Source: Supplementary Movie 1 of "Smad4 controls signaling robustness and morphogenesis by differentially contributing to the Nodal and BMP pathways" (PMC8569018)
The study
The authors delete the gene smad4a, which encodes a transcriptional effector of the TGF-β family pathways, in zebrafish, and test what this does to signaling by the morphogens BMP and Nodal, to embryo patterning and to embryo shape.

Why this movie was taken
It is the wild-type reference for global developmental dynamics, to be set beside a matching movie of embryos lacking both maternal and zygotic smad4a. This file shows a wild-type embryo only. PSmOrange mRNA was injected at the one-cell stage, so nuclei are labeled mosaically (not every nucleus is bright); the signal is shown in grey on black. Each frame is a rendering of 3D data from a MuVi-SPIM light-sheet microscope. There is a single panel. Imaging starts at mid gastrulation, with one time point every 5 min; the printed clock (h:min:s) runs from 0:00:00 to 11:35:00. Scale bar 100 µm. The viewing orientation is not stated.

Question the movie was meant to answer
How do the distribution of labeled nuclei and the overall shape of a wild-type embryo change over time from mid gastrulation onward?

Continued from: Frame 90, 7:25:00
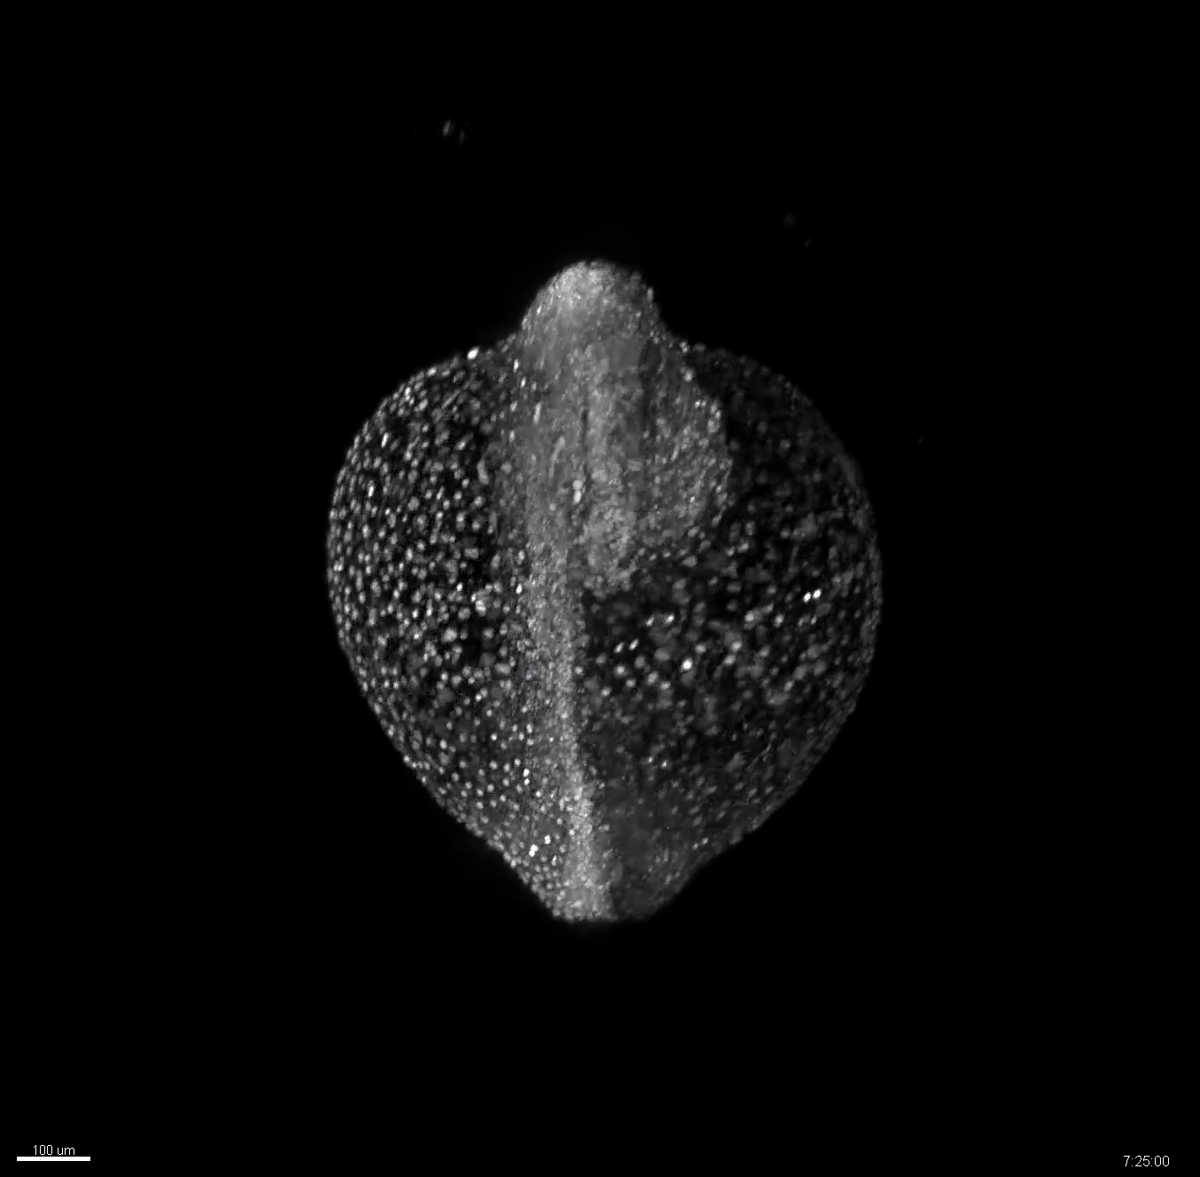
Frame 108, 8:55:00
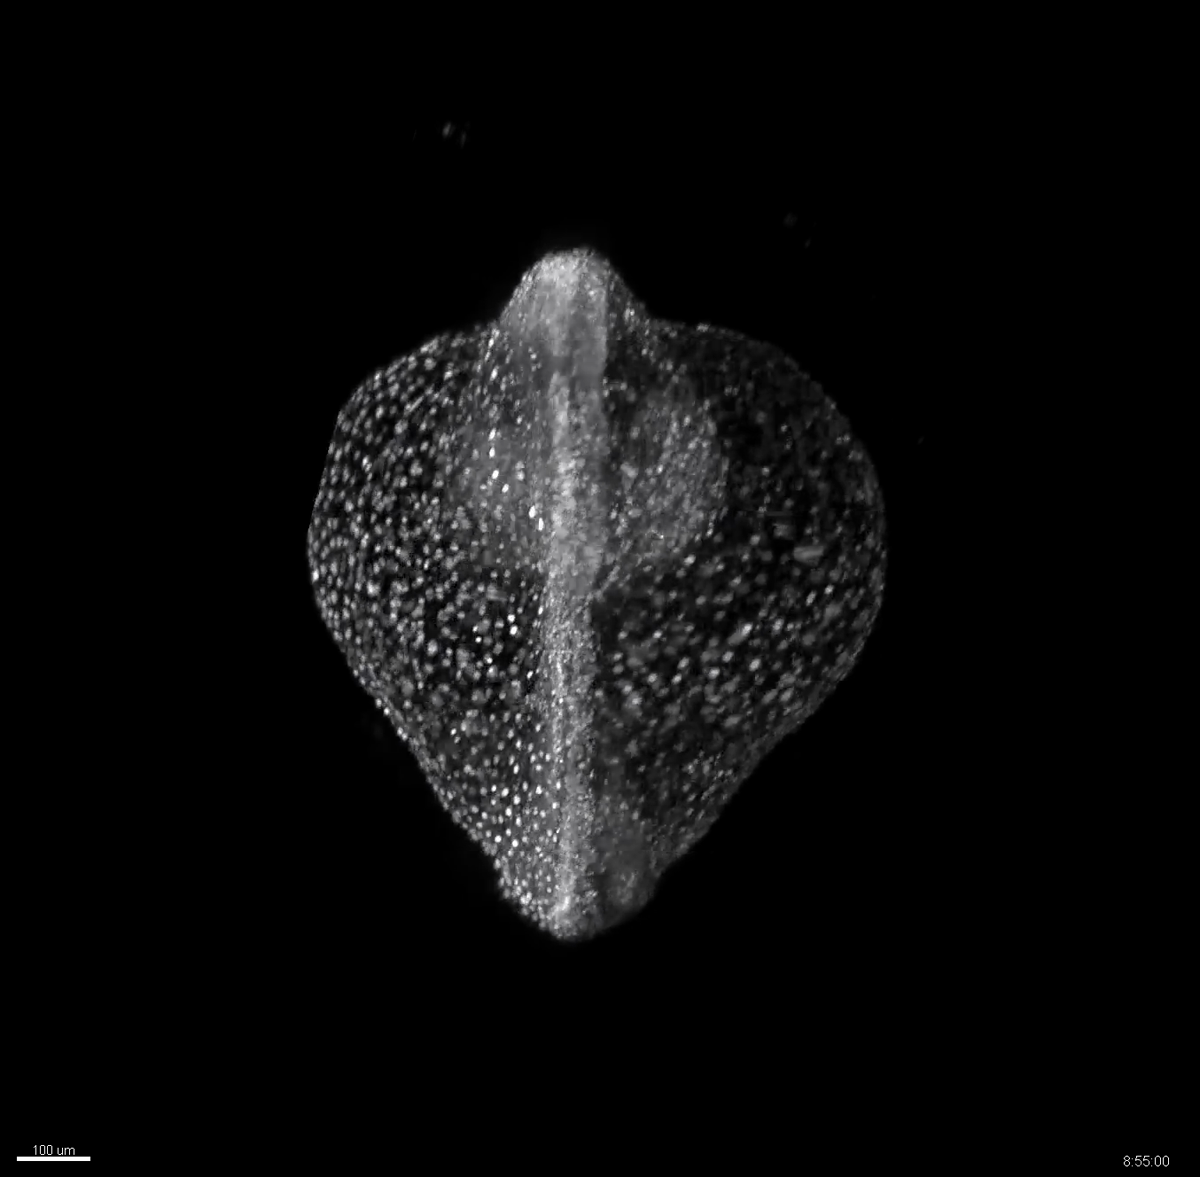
The embryo is still lengthening its axis while the head takes on bilateral form. The anterior lobe becomes a disc of tissue roughly 400 µm wide, spread on both sides of a dense midline core. The core probably includes the forebrain; the wings could be optic vesicles, head mesenchyme or surface ectoderm spreading over the yolk, which nuclei alone cannot separate. The core and trunk band shift toward each other until they line up, as expected if they lie on opposite faces and the embryo rolls slightly, so some of the new symmetry may be a change of view. The dark cleft fades after about 8:10, so it probably reflected that partial overlap at least in part.

The mid-trunk band narrows slightly to about 65 µm, consistent with continuing convergence. The tail end becomes more pointed, with small notches at its base by 8:40, probably the tailbud starting to stand out from the yolk. The embryo reaches about 960 µm; somites remain unresolved.

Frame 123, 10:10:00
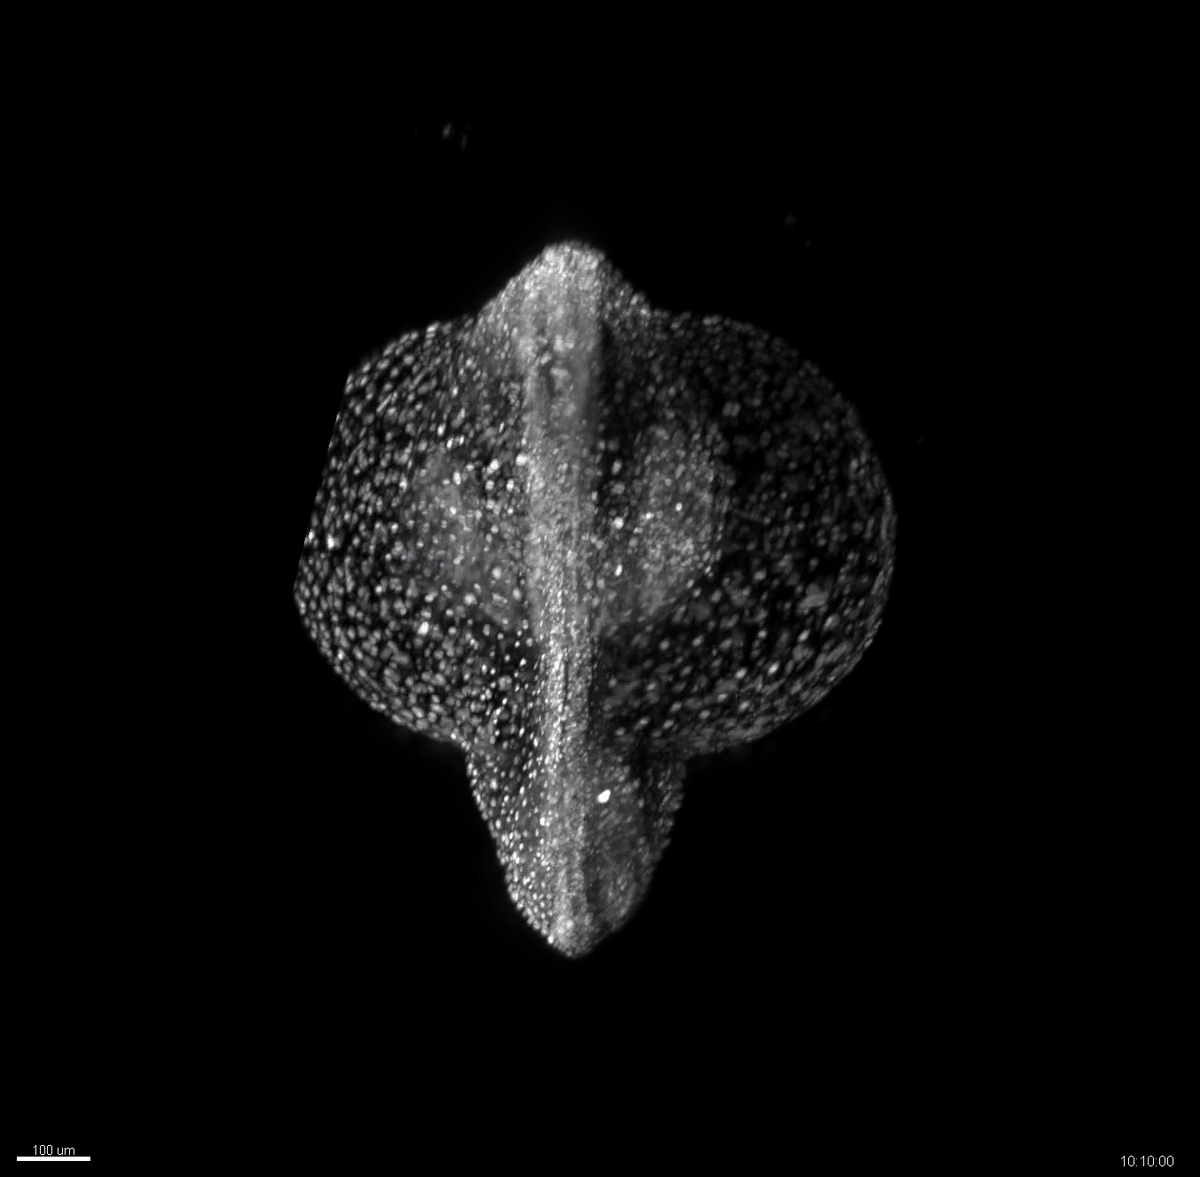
The embryo is probably forming its yolk extension: the posterior yolk is squeezed from a broad cone into a narrow stalk, leaving a rounder yolk ball in front. The flanks indent first on one side, by 9:20, then on both by 9:45. At the new neck, width falls from about 475 to 300 µm. The tail tip moves only about 20 µm, so constriction, more than tail outgrowth, drives this shape change. The ball widens slightly to roughly 830 µm despite one flank being cut off by the imaged volume, suggesting that yolk is displaced forward. Tension in the surface layers and the lengthening axis could drive this, but nuclei do not show force. This neck lies well ahead of the small notches I linked to the tailbud, so the tapering I noted was probably largely the precursor of this stalk.

In the head, darker gaps open between the core and its wings, which become separate lateral patches, possibly optic or lateral head tissue. A fine dark line appears in the trunk band, perhaps the neural midline. Somites remain unresolved.

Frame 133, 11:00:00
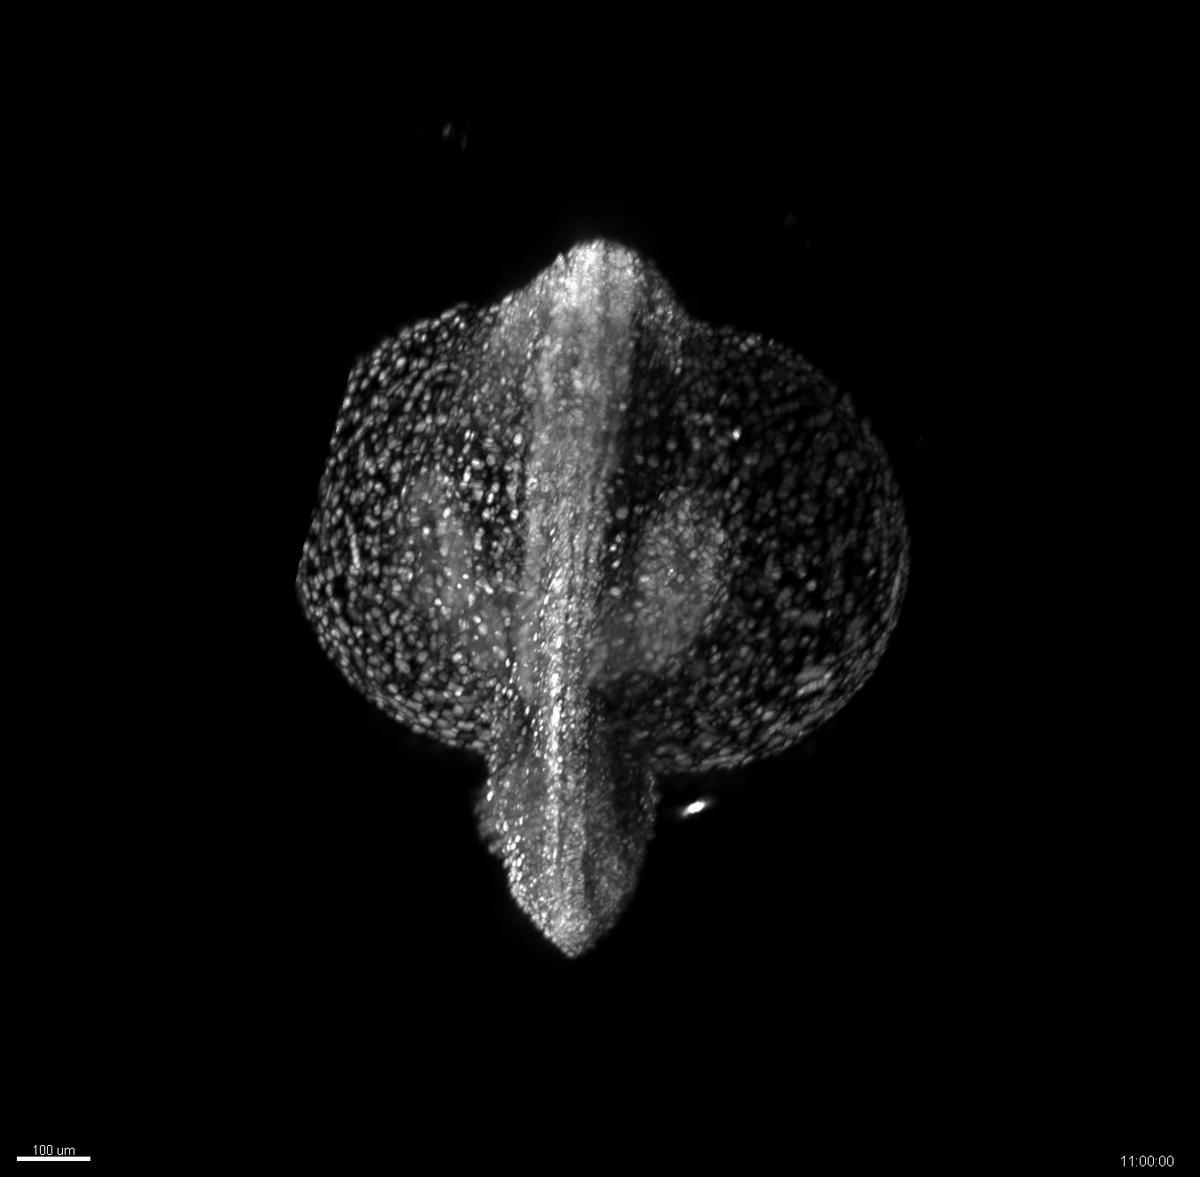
The embryo is still sculpting its yolk extension: the neck between yolk ball and posterior stalk narrows from about 295 to 245 µm by 10:50 and its sides become nearly parallel. It then stops narrowing in view as one flank of the stalk begins to bulge at 11:00. The tail tip barely moves, so constriction still outweighs axis lengthening in this view.

The lateral head patches become more compact, and the clearer one sharpens into an oval roughly 120 by 220 µm. Its paired position, size and dense nuclei now favour an optic vesicle or early cup over spreading surface tissue, although no lens or retinal layer is resolved. This oval shifts about 70 µm tailward, but the surface nuclei beside it on the yolk ball drift almost as far the same way, while the opposite flank creeps slightly headward. Tilting of the whole embryo therefore explains the shift better than the head advancing over the yolk.

Near the animal end, the axial band widens from about 90 to 135 µm, loses its dark mottling and gains lengthwise stripes, probably neural tissue and its borders. The bulge swings about 40 µm sideways, mostly after 10:45, so a roll or bend may explain part of this widening. Somites remain unresolved.

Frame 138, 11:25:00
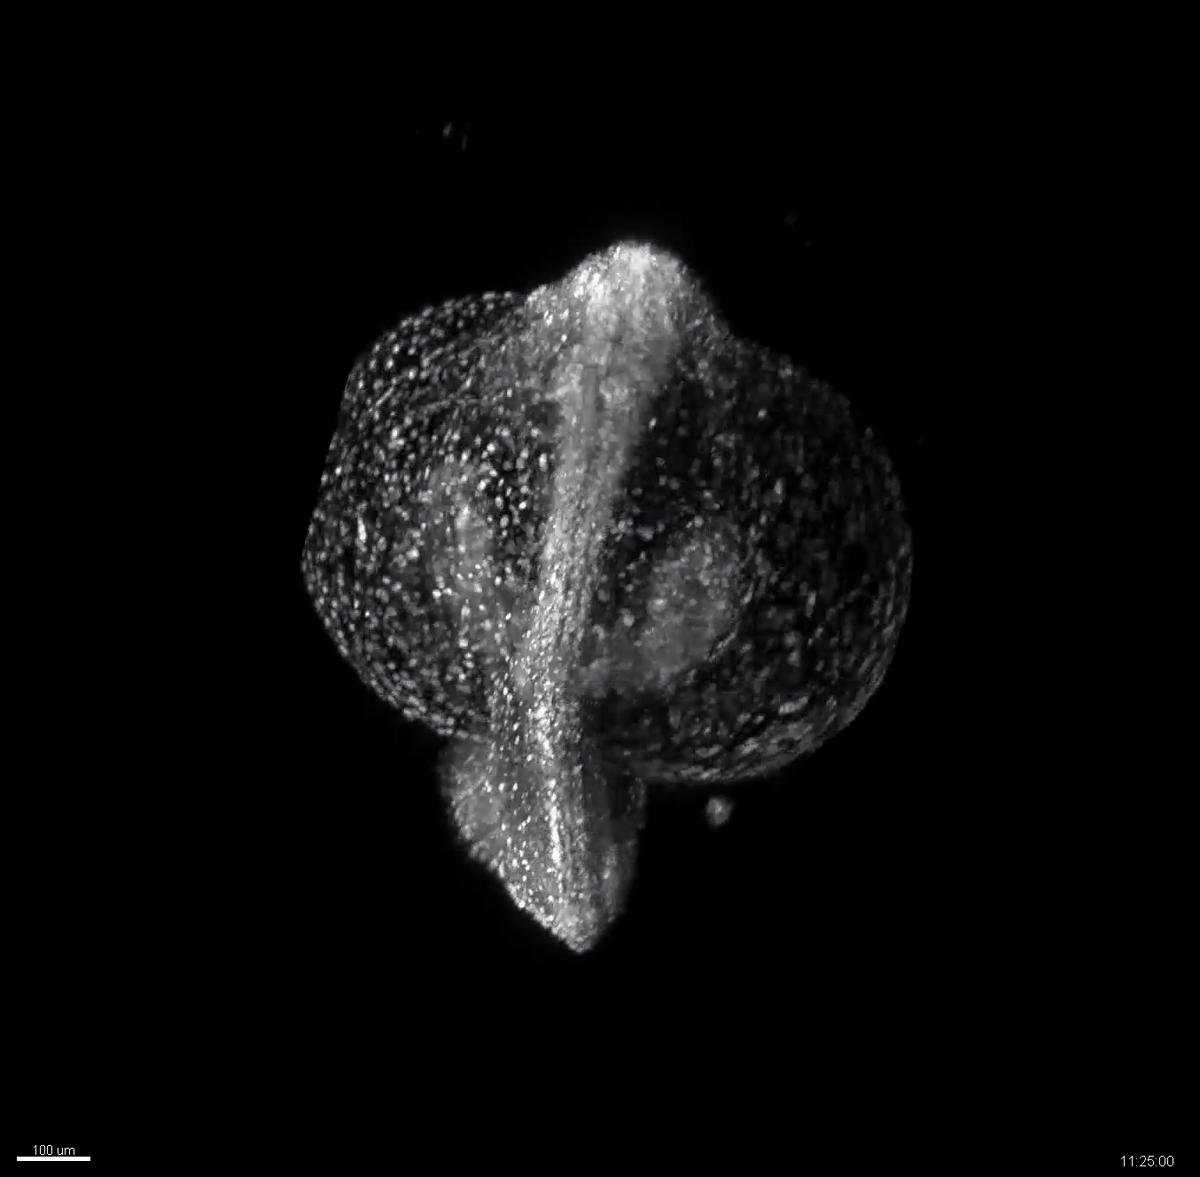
The embryo's axis bends and probably rolls slightly, and little new growth is evident. The head bulge swings about 45 µm sideways, mostly by 11:15, while the band near the yolk neck shifts the other way, leaving a kink where the trunk meets the stalk. The tail tip stays nearly in place. The drift is gradual and does not reverse, but brief muscle twitches would be missed at one image every 5 min; an axis growing against its mount, or passive turning of the embryo, seems more likely.

At mid-trunk the band looks narrower, falling from about 80 to 60 µm, which is fast for convergence and fits a more oblique view. One flank of the stalk also swells outward by about 50 µm, probably as the yolk extension comes into view beside the axis. The neck's projected width is no longer shrinking, so my earlier measurements of its constriction may partly reflect viewing angle.

The probable eye rudiment keeps its oval form and moves about 30 µm, while its partner barely shifts lengthwise, which favours tilt over continued head advance. Somites remain unresolved.

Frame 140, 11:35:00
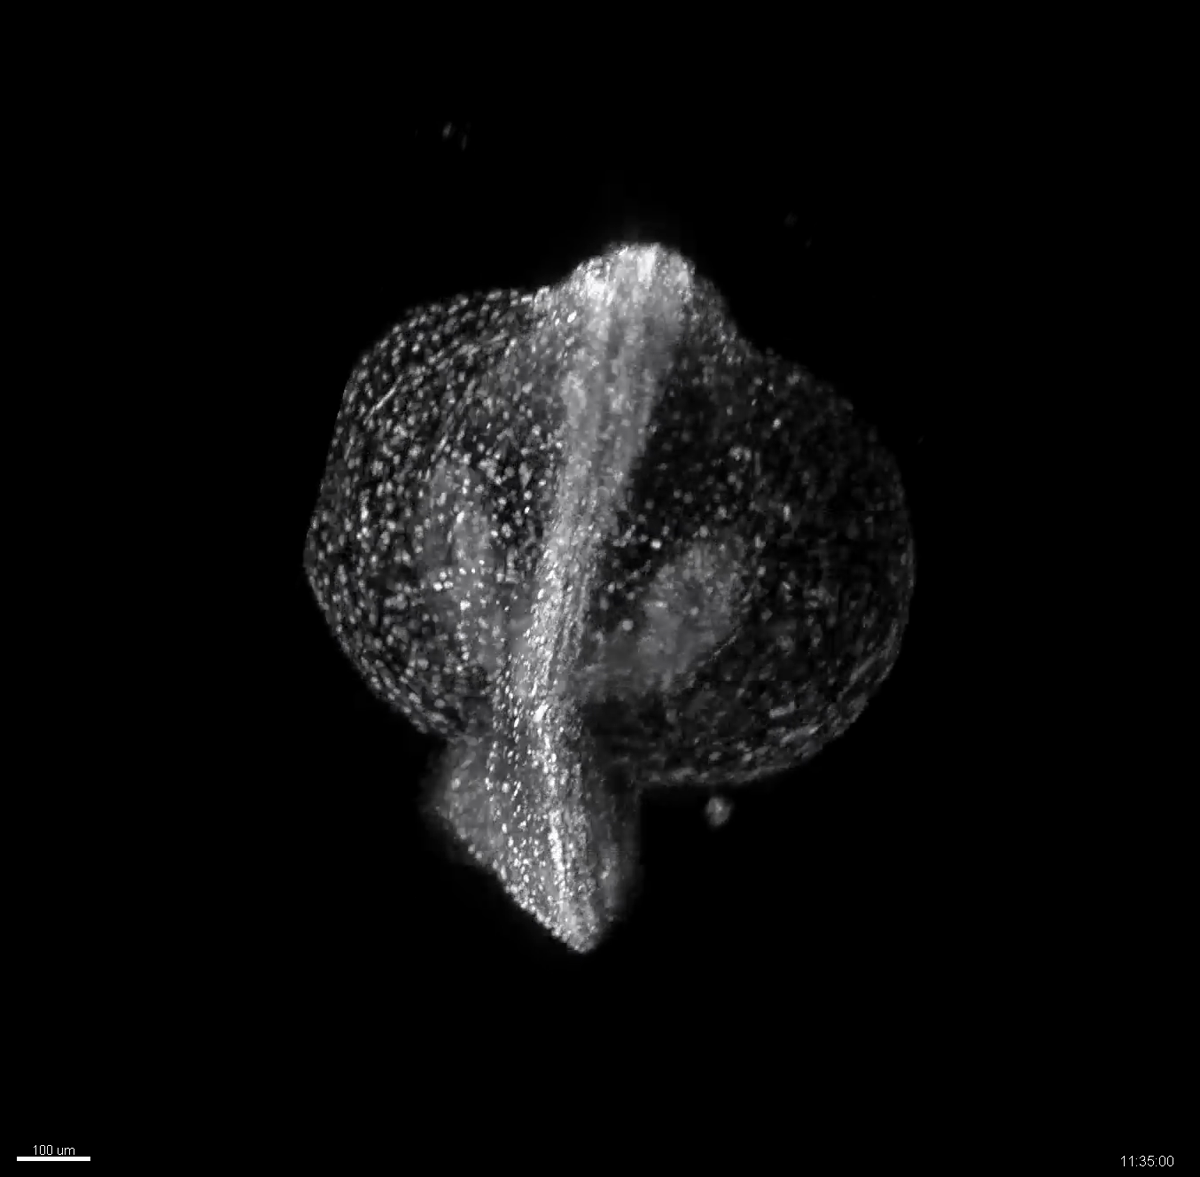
The embryo's overall shape barely changes over these last ten minutes. The tail tip stays in place and length holds near 1000 µm, so rapid axis growth is not evident. The bulge at the animal end shifts only slightly further sideways, by 5 to 15 µm, which is most simply slight continued tilting. The outer flank of the yolk extension spreads by about 25 µm but blurs, so motion or imperfect fusion of views may explain it.

Lengthwise stripes become clearer in the anterior band, probably neural tissue and its borders. The clearer eye rudiment stays oval; its fainter centre could hint at cup formation, but no lens or retinal layer is resolved. Both rudiments appear to lie on the face opposite the trunk band, so the bulge I called the head is now more probably hindbrain or anterior trunk seen in profile.

Since mid gastrulation, this wild-type embryo has turned a broad blastoderm into a narrow axis with paired probable eye rudiments and a constricted posterior yolk, giving the reference for the smad4a mutant.

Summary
Deep cells form the embryo while surface and yolk syncytial layers cover and help move them over the yolk. In other zebrafish work, Nodal induces mesendoderm, BMP patterns the dorsoventral axis and convergence and extension lengthen the body; this movie shows the tissue movements, not the signals.

At 0:00, PSmOrange-labeled nuclei form a broad blastoderm on a sphere about 750 µm across. Its margin is passing from view by 1:15, helped by rolling of the whole embryo, and the blastopore probably closes near 3:00. From about 2:00 the two halves of the view move in opposite directions and probably show opposite faces: a dense, axis-forming one and a cell-poor one over the yolk. By 4:30, fine nuclei narrow into a band, the probable dorsal axis, while larger, spaced nuclei remain over the yolk. The trunk band is narrow by 6:00 and the tail end follows by 7:25, as anterior tissue thickens. From about 9:20 the posterior yolk constricts, probably forming the yolk extension, and by 11:00 paired oval tissues, probably eye rudiments, flank the midline. The embryo ends about 1000 µm long, with bending and probable tilting dominating the last half hour.

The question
Labeled nuclei change from a broad cap to near-complete yolk cover on this side (0:00 to 1:30), then their densest population concentrates into a narrow axis (4:30, 7:25). Later, paired anterior tissues and lengthwise stripes appear (11:00). The outline changes from a sphere to an oval, then a tapered shape, and finally a yolk ball with a narrow posterior stalk.

The movie answers this clearly for overall shape, but partly for nuclear distribution: mosaic label, uneven view quality, rolling, superimposed or adjoining faces and no cell tracks hide cell paths. Margin speed and late widths depend on how the embryo turns. One wild-type embryo cannot show normal variation, Smad4a's role or BMP and Nodal activity.

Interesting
First, the trunk band narrows before the tail end (6:00 versus 7:25). Convergence may proceed from trunk to tail, or the tailbud may keep a broader cell supply. I am moderately sure of the order, less of the cause, because one edge of the band may be a change of face rather than a tissue border. Nuclear tracking with a membrane marker could separate these.

Second, the posterior yolk constricts while the tail tip barely moves (9:20 to 10:50). Surface tension or axial tissue may reshape the yolk with little outgrowth. I am confident of the shape change, though not its exact size or force. Three-dimensional volume measurements, a myosin reporter and local laser cuts could test this.

Third, nuclei over the yolk look rounder and sparser at 7:25, but denser, often elongated and aligned along the ball's edge at 11:00. Surface cells may be stretching, or ectoderm may be spreading ventrally. Confidence is low, because blur and oblique viewing could contribute. Layer-specific reporters and membrane labeling would identify the cells and their shapes.

